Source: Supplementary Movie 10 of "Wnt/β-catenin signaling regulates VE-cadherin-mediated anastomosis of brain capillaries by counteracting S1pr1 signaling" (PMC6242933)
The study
The authors film growing hindbrain capillaries (central arteries, CtAs) in living zebrafish embryos and block Wnt signalling at chosen times, with a drug or genetically, to test what it does in brain vessel development.

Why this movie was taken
It is the genetic-block case, paired with a control movie of embryos expressing mCherry alone. A heat shock at 26 hours post fertilisation (hpf) switched on mCherry-dnTcf, a dominant-negative Tcf that blocks Wnt-dependent transcription, in endothelial cells only. The single greyscale panel shows lifeact-GFP from Tg(fli1a:lifeact-GFP), which labels endothelial actin; mCherry does not appear to be shown. Confocal stacks were taken every 20 min from about 34 hpf; dorsal view, anterior to the left. The frames carry a scale bar (its label appears to read 10 µm, unsure) and a small clock that is not reliably legible.

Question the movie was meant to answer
How do the capillary sprouts and their actin change over the hours filmed when endothelial Wnt signalling is blocked, and does this differ from the control?

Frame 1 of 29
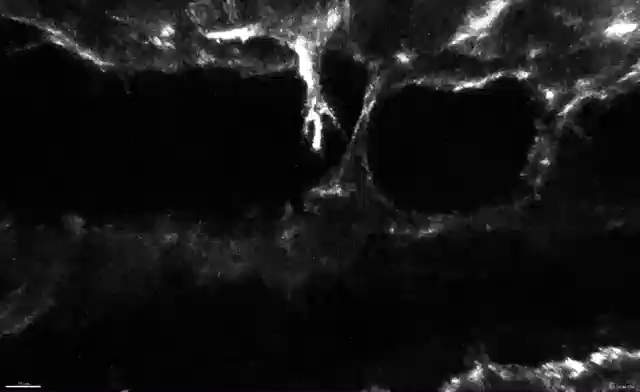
The hindbrain is acquiring its first internal capillaries, the central arteries (CtAs). In zebrafish, the paired primordial hindbrain channels, veins running along each side of the hindbrain, are already joined to the midline basilar artery by 28–32 hours through connections lining the hindbrain ventrally; from about 32 hours, tip cells leave the channels' dorsal wall and migrate into neural tissue [PMC4456509]. They extend actin-rich filopodia, touch neighbouring sprouts or the basilar artery, build VE-cadherin junctions at the contact, and finally open a lumen that carries blood. Wnt ligands from neural cells are known to support this programme through β-catenin/Tcf transcription in endothelium. Here dnTcf was induced about eight hours before filming, after vessel identity was established, so the test is whether sprouts still extend, stabilise contacts and fuse without that transcription.

Lifeact-GFP shows sprouting already under way. The actin-rich band along one side is probably a primordial hindbrain channel, and the dimmer central band probably the basilar artery or midline vessels. One sprout reaches inward from the channel, its stalk and forked tip packed with F-actin, and sends a fine side process toward a slender neighbouring strand. That strand, and another farther posterior, span most or all of the gap to the central band and hold little actin, so they are probably the older, deeper channel-to-artery connections rather than new CtA sprouts. Tip-cell protrusion therefore is not abolished at this stage. Whether the apparent contacts are true junctions, or lie at different depths in the projection, cannot be told from actin alone.

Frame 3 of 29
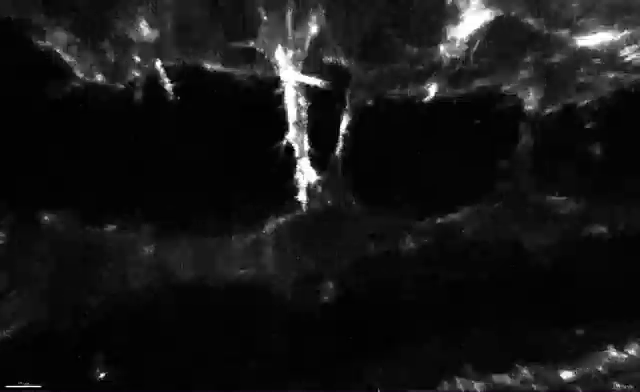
The dnTcf-expressing sprout is still migrating inward, so tip-cell motility and actin assembly do not visibly require ongoing Tcf transcription over these 40 minutes. Its forked tip resolves into one leading process, which extends across the gap until it meets, or overlies, the edge of the central band. The fine process aimed at the neighbouring sprout shortens into a stubby, actin-rich bulge, so that apparent contact was transient and probably exploratory.

Behind the tip, the stalk thickens and shows two actin-rich margins with a dimmer strip between them. This could be cell cortex or two cells side by side; it does not prove a lumen. Short filopodia line the stalk, and a new thick side process projects near its base toward the neighbour. Meanwhile the neighbouring strand keeps F-actin mainly in its upper part, and its lower end becomes faint, as does the posterior strand. These could be thinning connections, lower actin or a shift in depth; the frames do not yet show that any has broken.

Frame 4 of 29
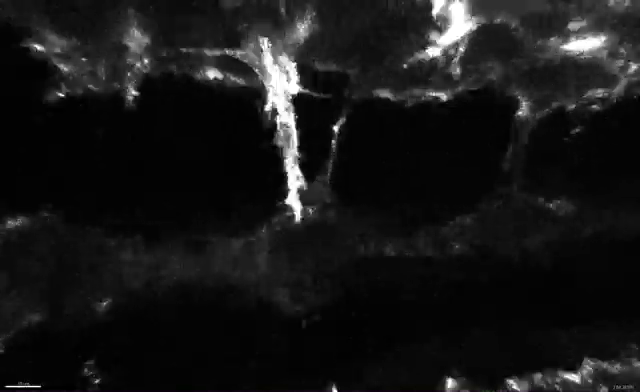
The sprout holds its reach at the central band while its actin reorganises behind the tip, as expected if exploration is giving way to adhesion or pulling, though neither is shown here. The tip now overlaps the band's edge slightly, an advance small enough to be partly tissue drift, and no continuous actin link into the band is visible. The thick side process at the sprout's base has collapsed within 20 minutes to a fine thread, still pointing at the neighbour, while F-actin fills the base more broadly. This is a second side process withdrawing without a lasting connection.

The neighbouring strand has thinned to a fine line with a bright spot near its upper bend, yet it can still be traced down to a faint patch beside the sprout's tip, so it has not clearly broken. It may be a narrow older connection lying partly out of depth, or a stretched or retracting process. Losing side processes would fit weak junctional adhesion after Tcf block, but control sprouts retract processes too, so this alone cannot show a defect.

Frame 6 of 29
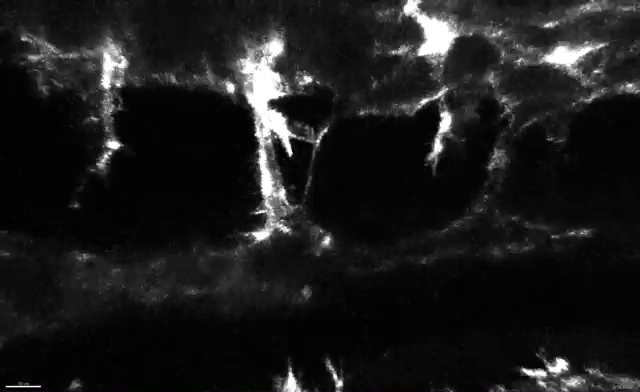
Endothelial cells under Tcf block are still starting new sprouts, so invasion continues while the first sprout works at its target. Over these 40 minutes an anterior stub grows steadily out of the channel into the gap, led by an actin-rich knot and a faint thin process. A second sprout emerges posteriorly within the first 20 minutes, then fills with F-actin. Spiky protrusions also appear from the opposite side.

The first sprout's tip bends along the central band, then spreads into a short-armed, actin-rich foot. This probably reflects adhesion or a search for a partner, and it strengthens the case for contact without proving a junction. Behind it, the lower stalk again shows paired margins. Its base sends out a stout new spike and a fine thread that reaches the neighbouring strand's bend, a renewed attempt after earlier withdrawals.

The neighbouring strand persists, and the posterior strand again traces to the central band, so its earlier fading was probably not disconnection.

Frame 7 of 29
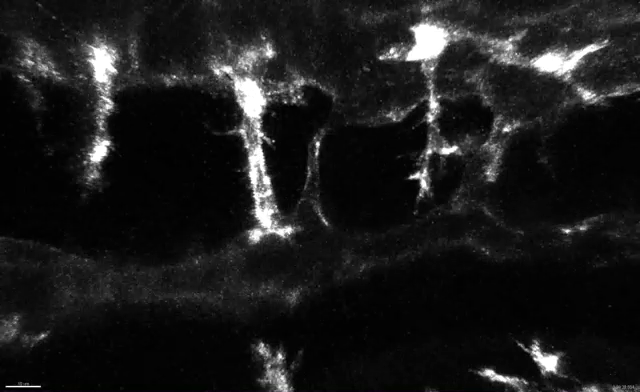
The neighbouring strand now looks like a narrow vessel rather than a retracting thread. Within 20 minutes its F-actin separates into two margins around a dim core, and its lower end splays into two legs, one reaching the central band and the other pointing toward the first sprout's foot. This fits an older channel-to-midline connection better than a new bridge built under Tcf block, though a cell body moving in, a flattening cell or a shift in depth could look the same.

The first sprout withdraws its stout spike and the thread that touched this strand, a third failed side contact, yet keeps its foot on the band. This suggests its anchorage there is more durable than its lateral contacts.

The posterior sprout advances quickly, probably by about 10 µm, and puts out side filopodia, one toward the posterior strand. The anterior stub gains no ground, and its fine leading process fades. So far, Tcf block stops neither invasion nor apparent contact.

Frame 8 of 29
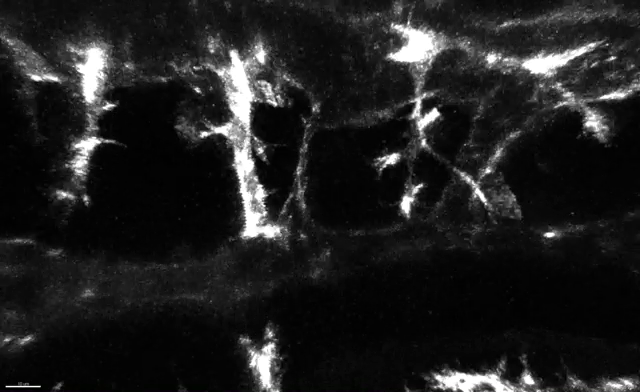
The capillary network is now exploring sideways, with sprouts probing one another as well as the midline while Tcf is blocked. The posterior sprout sends a long, actin-rich process obliquely from mid-stalk, and within 20 minutes it meets or crosses the posterior strand, which carries a new broad, faint sheet nearby. This is a candidate first step of anastomosis, but actin alone cannot separate a junction from an overlap in depth. Its main tip advances only modestly, and the stalk behind it has thinned.

The first sprout keeps its foot on the central band. Its fine anterior filopodium has become a stout arm ending in a faint, lamella-like fan, while the anterior sprout extends filopodia toward it across a gap that remains open. Another sprout emerges farther posterior, so initiation continues.

The neighbouring strand narrows again, its legs now crossing as thin threads, one reaching the first sprout's foot. Its width is therefore not stable from frame to frame; a remodelling narrow vessel or a small shift in depth could both do this, and neither proves or excludes a lumen.

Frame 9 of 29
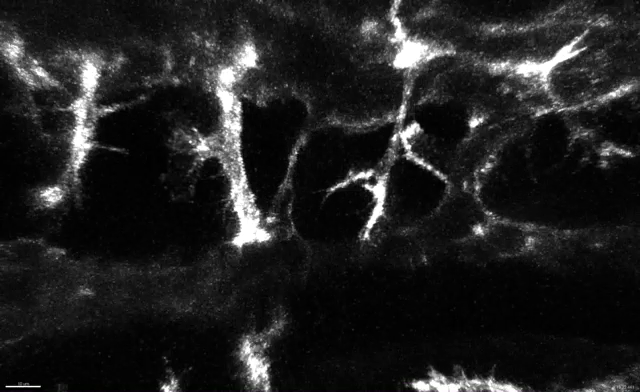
The posterior sprout turns back to midline invasion: within 20 minutes its thinned stalk refills with F-actin and its tip advances, probably by about 10 µm, bending anteriorly to the edge of the central band. This could be the cell body or cortical actin moving forward behind a leading protrusion. Tip migration thus remains vigorous under Tcf block.

Its side contacts are less stable. The oblique process has shortened and now stops short of the posterior strand's main line, while the sheet beside that strand has gone. The candidate anastomosis in the last note was therefore probably transient, although a faint residual link cannot be excluded. A small anterior tuft has meanwhile grown into a long, forked process aimed at the neighbouring strand, still across a gap.

The first sprout keeps its foot as its anterior arm shortens and frays. The neighbouring strand's legs persist faintly, one with an actin spot beside that foot. The anterior sprout lengthens its filopodia without clear advance. Repeated loss of side contacts fits weak stabilisation, but needs the control for comparison.

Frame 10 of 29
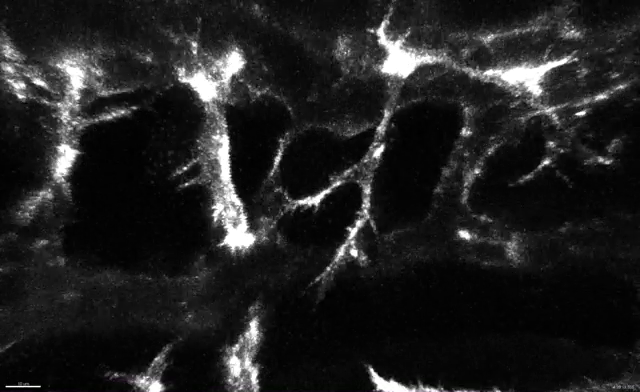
The posterior sprout has exchanged a failed partner for a new one, so endothelial cells under Tcf block can still complete a lateral approach. Within 20 minutes its anterior-pointing process extends across the remaining gap, thickens with F-actin and meets the lower end of the neighbouring strand. The base broadens into a triangular branch point, probably as cell body or cortex moves into the arm. This is the strongest candidate anastomosis so far, but an overlap in depth remains possible, and only persistence will suggest a stable junction.

The oblique process on the sprout's other side is gone, confirming that its contact with the posterior strand was transient. The main tip, meanwhile, advances over the central band as a tapering process, probably by 15–20 µm, so branching has not stalled migration.

The first sprout holds its foot on the band while its anterior arm collapses to short filopodia, again showing that its midline attachment outlasts its side probes. Faint actin lies between this foot and the new meeting point, without a clear link.

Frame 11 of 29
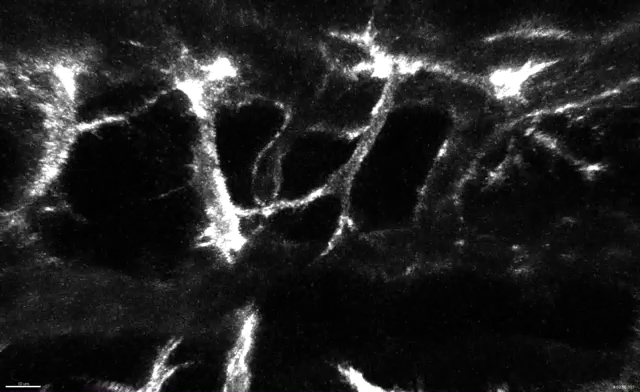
Under Tcf block, sprouts are still reaching one another sideways: within 20 minutes the posterior sprout's arm lengthens past the neighbouring strand to meet the first sprout's lower stalk, so an actin-rich bridge now spans two sprouts. Persistence of this arm strengthens the anastomosis candidate, though actin cannot show whether VE-cadherin junctions hold it or the processes overlap in depth.

The neighbouring strand again shows two thin margins around a dim core, closing onto the bridge. Recurring paired walls fit a narrow older vessel, but a flattened cell or paired processes could look the same.

The posterior sprout's main tip pulls back, by about 10 µm, as the arm extends, perhaps because the cell shifts its actin and effort to the lateral contact. Its upper stalk also sends a short process toward the strand's bend.

Farther anterior, the anterior sprout's process now traces faintly to the first sprout's base, another possible contact. The first sprout keeps its midline foot, now frayed into short protrusions.

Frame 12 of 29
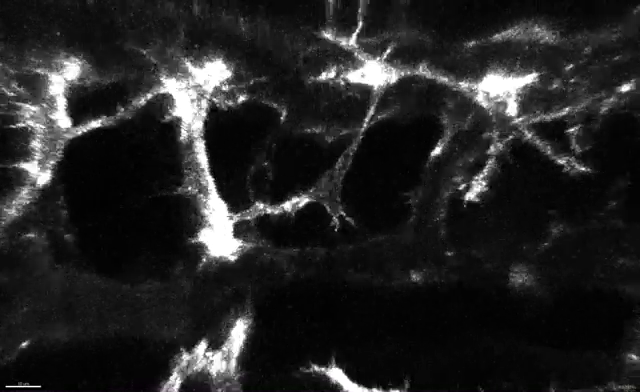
Lateral connections are now being reinforced under Tcf block. Within 20 minutes the anterior sprout's link to the first sprout's base fills with F-actin along its whole length, turning a faint trace into a continuous, thicker bridge. This is probably cortex or cell body spreading along a filopodial path, and it makes this site a stronger anastomosis candidate, though a VE-cadherin junction is still unproven.

The posterior sprout keeps its arm on the first sprout's lower stalk while its main tip withdraws further, by roughly 10–15 µm, to a few short, splayed filopodia. The branch point spreads into a broad, thin web above a narrow stalk. Both changes support the guess that the cell is favouring its lateral contact over midline invasion.

The neighbouring strand fades, and its paired margins are barely traceable, so a stable lumen there is now less likely. The first sprout's foot rounds up into a dense actin mass at the midline, consistent with firmer anchorage or contraction. Farther posterior, another sprout lengthens and thickens, so invasion continues.

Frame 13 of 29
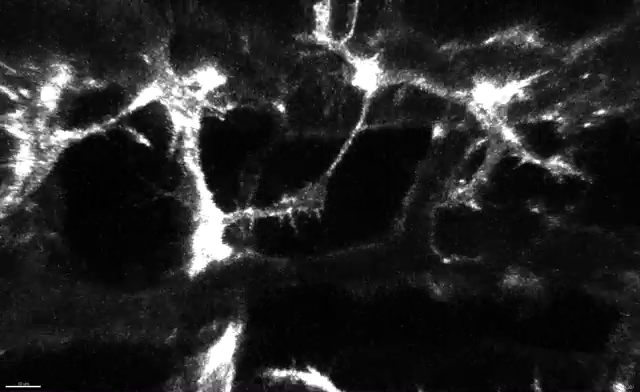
Under Tcf block, the lateral connections are outlasting the sprout tips that made them. The posterior sprout's splayed midline tip has been absorbed and its web narrowed, so its thin stalk now runs into the arm on the first sprout's lower stalk. Short filopodia line the arm's midline-facing side, so protrusion near the midline now comes from the bridge. At its base the same sprout sends long, actin-rich processes outward, away from the midline, so exploration has not stopped everywhere. Three frames of apparent contact strengthen the anastomosis candidate without proving a junction.

The anterior bridge also persists, but its F-actin concentrates into a wedge at the first sprout's base. Its middle thins and buds a new side process, probably 7–8 µm long, so this link is still remodelling.

The first sprout's foot pushes a little further over the central band. The posterior strand shows two walls that curve into the edges of that band, as expected of an older vessel already joined to the midline, and the farther posterior sprout lays a frayed process against its posterior wall. The neighbouring strand is now almost untraceable, perhaps withdrawn or simply low in actin, giving no support for a stable lumen there.

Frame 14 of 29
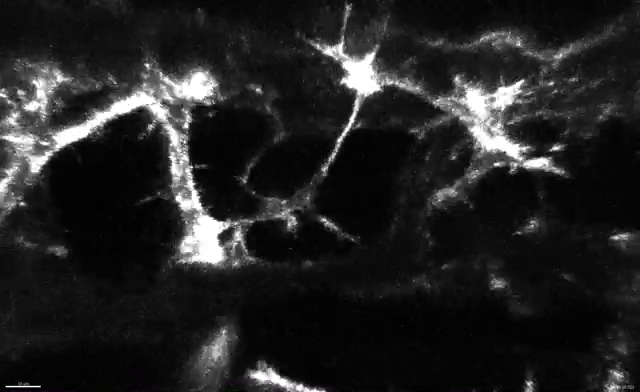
Under Tcf block, the anterior bridge is filling out from a remodelling link into a thicker cord. Within 20 minutes its thin middle gains F-actin to an almost even width, its side process is lost, and it runs smoothly into one margin of the first sprout's stalk. This probably reflects a cell body or cortex spreading across the link; it makes a strong anastomosis candidate, but only persistence would show a stable contact, and VE-cadherin junctions remain unproven. The first sprout's stalk widens into two actin-rich margins around a dim core, which could be an early lumen or two cells side by side, while its foot flattens along the midline.

The neighbouring strand reappears as a continuous thread reaching the posterior sprout's arm, so it was low in actin, not withdrawn. That arm persists for a fourth frame, and its branch point sends a new process toward the midline, probably about 15 µm long. The sprout farther posterior keeps a broad process against the posterior strand and pushes a blunt spur posteriorly, so its exploration continues.

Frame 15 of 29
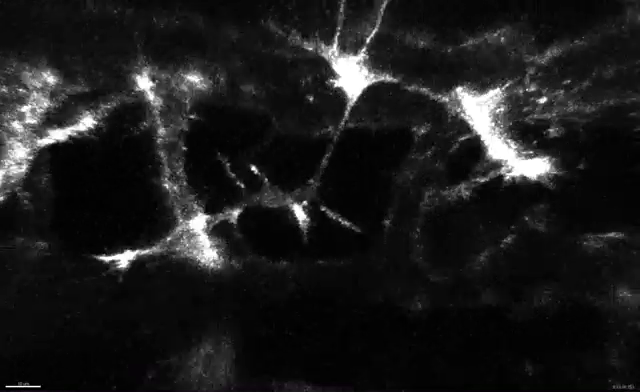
The first sprout is exploring again under Tcf block, this time along the midline. Within 20 minutes its compact foot loosens and sends out an arm, probably 20–25 µm long, that runs anteriorly along the central band to a dense, branched, F-actin-rich tip. A protrusion this long could begin migration or simply be a probe. The stalk behind it dims and widens between two faint margins, perhaps because cortical actin or a cell body has moved forward. An early lumen remains possible but unproven.

The anterior bridge loses F-actin where it joins this sprout and is now only faintly traceable there. Other structures also dim, so a depth shift may contribute.

The neighbouring strand no longer spans the gap: two short threads rise from the posterior sprout's arm, suggesting that it broke or withdrew, although a narrow vessel slipping out of depth would look similar. The arm itself persists for a fifth frame and grows a stout, actin-rich spike toward the midline. Contacts here are thus still being made and lost unevenly, and the control is needed to judge whether that is abnormal.

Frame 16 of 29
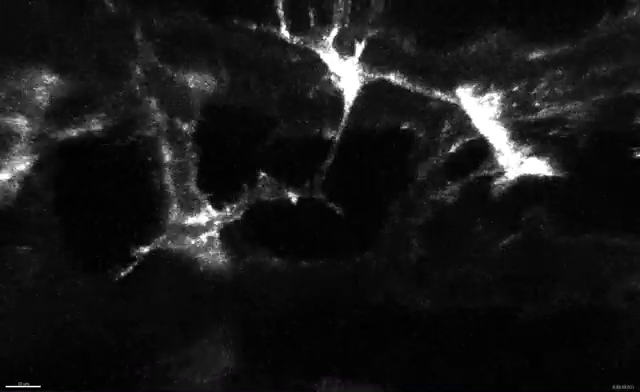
The first sprout is reorganising around its contact with the posterior sprout's arm instead of building on its midline probe. Within 20 minutes its anterior arm loses the dense, branched tip and becomes a thinner process, probably about 18 µm long, pointing obliquely across the central band. The foot's actin mass resolves into two bars running toward the arm. In other zebrafish vessels, paired actin lines can mark the edges of a widening junctional ring, but cortex or overlapping cells would look similar. The stalk's two margins are now clearer around a dim core, strengthening the lumen candidate without proving it.

The arm persists for a sixth frame but is quieter: its stout spike collapses to a spot and its side processes shorten. Meanwhile F-actin thickens the link between the bases of the two posterior sprouts along the channel side. The anterior bridge no longer traces to the first sprout, probably through detachment, although wider anterior dimming allows a depth shift.

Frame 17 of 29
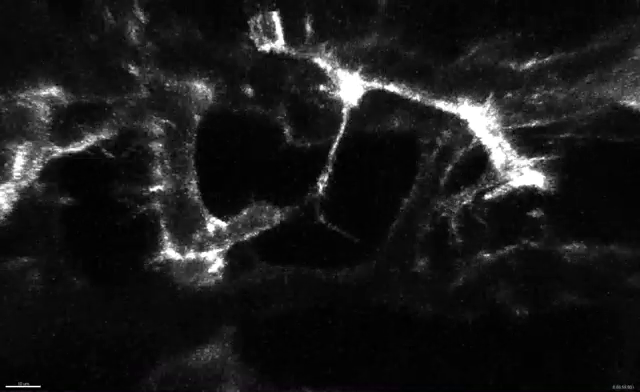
The first sprout is widening into its lateral contact, which makes a lumenised link under Tcf block more plausible. Within 20 minutes its stalk spreads to about 10 µm between two F-actin margins. The anterior half of the arm, thread-like before, swells into a tapering sleeve with similar edges around a dim core. The paired bars of the last note now look more like vessel margins than a junctional ring, though a cell body spreading into the arm could look the same. The first sprout's anterior arm is gone, so its midline exploration has stopped.

The sleeve narrows to a faint end just short of the posterior sprout's stalk, where an actin spot and a fine thread remain. The arm therefore persists for a seventh frame, but its posterior join looks weak and could have loosened or shifted in depth.

Along the channel side, the link between the two posterior sprouts fills further with F-actin. The nearer branch point loses its spikes and rounds up, while the farther sprout extends a short new spike anteriorly.

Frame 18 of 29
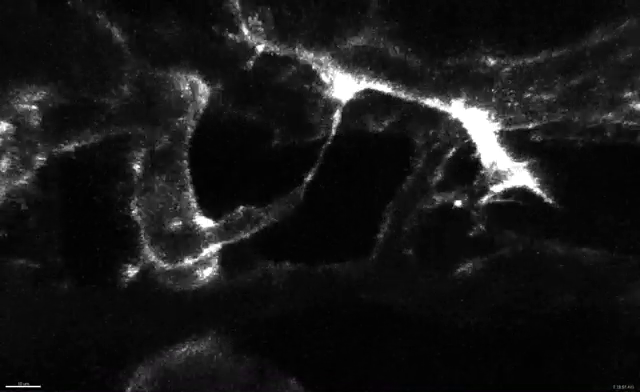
The link between the two sprouts now looks continuous under Tcf block. Within 20 minutes the sleeve's tapering end extends by several micrometres and runs into the posterior sprout's stalk as one smooth curve, while the loose thread beyond it disappears. The weak join suspected in the last note has therefore not come apart, and this eighth frame of contact strengthens the anastomosis candidate. The curved, spike-free stalk may be under tension, but it is still thread-like, so any lumen would stop at the sleeve.

The first sprout's stalk widens again, from about 10 to 14 µm, and its far margin now sweeps unbroken round into the sleeve. This progressive, coordinated widening favours an expanding lumen over two cells side by side, although a flattened cell remains possible and no blood flow is shown. Small actin clusters keep its foot at the midline.

The farther posterior sprout's blunt tip forks, so exploration continues there. The anterior sprout's bridge dims further, without clear reattachment.

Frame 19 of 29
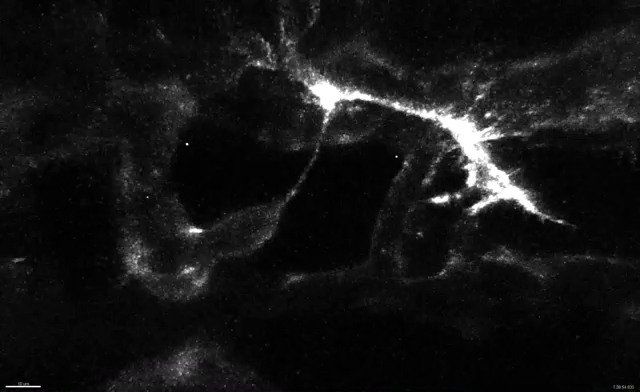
The lumen-like compartment is pushing farther into the lateral link under Tcf block. Within 20 minutes the sleeve beside the first sprout swells, from about 6 to 11 µm near its far end, and its taper becomes a blunt bulb. That shape fits a fluid-filled lumen expanding against a still-narrow, probably unlumenised thread, although a spreading cell body remains possible. The thread stays joined to the posterior sprout's base for a ninth frame but thins slightly, so the contact endures without visibly opening. The first sprout's margins blur and dim, probably from a depth shift rather than collapse, because its outline holds.

The farther posterior sprout resumes active invasion: its main tip lengthens, probably by about 10 µm allowing for drift, while its body narrows and grows side filopodia. Stout, actin-rich processes point toward the posterior strand without clearly meeting it. That strand keeps its two faint margins running into the edge of the central band, so it is probably an older, open connection between the channel and the midline artery rather than one made during filming.

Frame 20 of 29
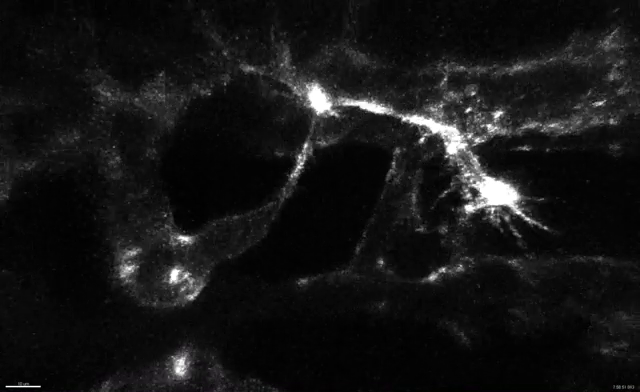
The farther posterior sprout is still exploring under Tcf block, but it is regrouping rather than advancing. Within 20 minutes its F-actin gathers into a dense mass near the front, fringed by a comb of filopodia facing the midline. Behind the mass, the stalk dims and frays. This probably reflects a cell body or contracted cortex moving forward, while the long leading process shortens slightly beyond the tissue drift. Its stout processes toward the posterior strand are lost, leaving no clear contact.

The lateral link persists for a tenth frame, and its previously thinning thread refills and broadens with F-actin. The sleeve's blunt bulb becomes a funnel running smoothly into it. This fits cell spreading or reinforcement as well as lumen extension, so the fluid-driven bulge is less secure. The posterior strand's two margins sharpen and diverge toward the midline, in keeping with an older open vessel. The first sprout's foot rounds out with discrete actin clusters, without a visible new contact.

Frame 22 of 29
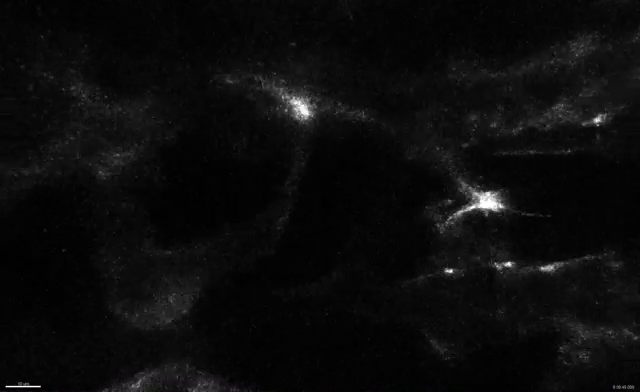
The farther posterior sprout is trading many-sided exploration for a few directed processes under Tcf block. Over the first 20 minutes its leading process shortens while a stout anterior branch forms among the comb of filopodia. By the next frame most of the comb is gone, leaving that branch, now probably about 14 µm long and pointing toward the posterior strand, and one fine posterior filopodium. Its actin-rich body makes no net advance once tissue drift is allowed for, and no contact is visible.

In the first 20 minutes the sleeve also reopens, its two margins spreading around a broader dim core well along the link. This restores support for an expanding lumen after the funnel shape weakened it, though flow remains unshown.

Nearly all structures then dim together, probably from a depth shift or signal loss, so the fading posterior strand and link should not be read as regression. The first sprout's faint outline persists. A beaded actin line at the central band could mark junctions or simply a newly exposed edge.

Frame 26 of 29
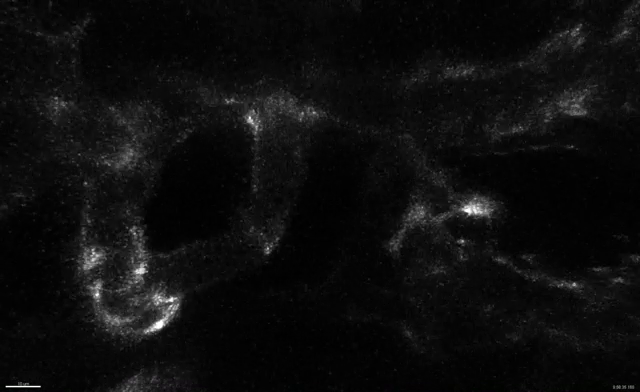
The two linked sprouts are now probably joined by a continuous lumen, closing a capillary loop with the channel side despite induced Tcf block. The posterior sprout's stalk, about 5 µm wide before, first broadens near the lateral link. A wedge then opens from the channel side, tapering toward that link, and within 40 minutes more the whole stalk is about 15–17 µm wide with actin-rich margins. This suggests lumens expanding from both ends and meeting, though cell spreading remains possible and flow is unseen. The dense actin knot at its base spreads and disperses as the stalk opens, perhaps as cells rearrange around the lumen.

The first sprout's rounded midline end gains a bright F-actin crescent, which could be reinforced cortex or a junction; no opening into a midline vessel is visible. The farther posterior sprout loses its posterior filopodium, while its anterior branch develops a broader tip without a clear new connection. The link's reappearance confirms that its earlier dimming was not regression.

From the arm's first contact with the first sprout, this opening took about four and a half to five hours. In the paired mCherry control, a comparable link went from contact to an open loop in about two hours, so fusion here is possible but slow.

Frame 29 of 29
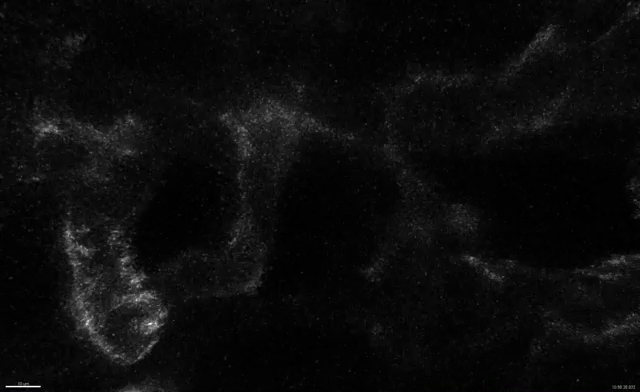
The capillary loop built under Tcf block holds to the end of filming, so this connection was not transient. Over the last hour, the linked sprouts keep paired F-actin margins around a dim core, about 12 µm apart in the link and 17 µm in the posterior stalk, although the link itself dims at the end. A sustained lumen remains the best reading, without flow to prove it.

The first sprout's end pushes, probably by about 7 µm, toward the midline. Its actin crescent gains a second, inner arc, and the two become a ring-like outline around a dim pocket. This could be a junctional ring, a cell's cortex or a lumen pocket; no midline opening is visible. The control's opened sprout carries a similar ring at its blunt midline end, so the ring is not in itself a sign of the block. An actin patch on its anterior margin brightens, then disperses.

The farther posterior sprout's dense actin body becomes diffuse and stays so when neighbours brighten again, suggesting real cytoskeletal relaxation. It ends without a clear connection. Tcf block here spared invasion and one lateral fusion. Control sprouts also lose side processes and leave some links unopened, so what sets this embryo apart is mainly the slow opening of the link.

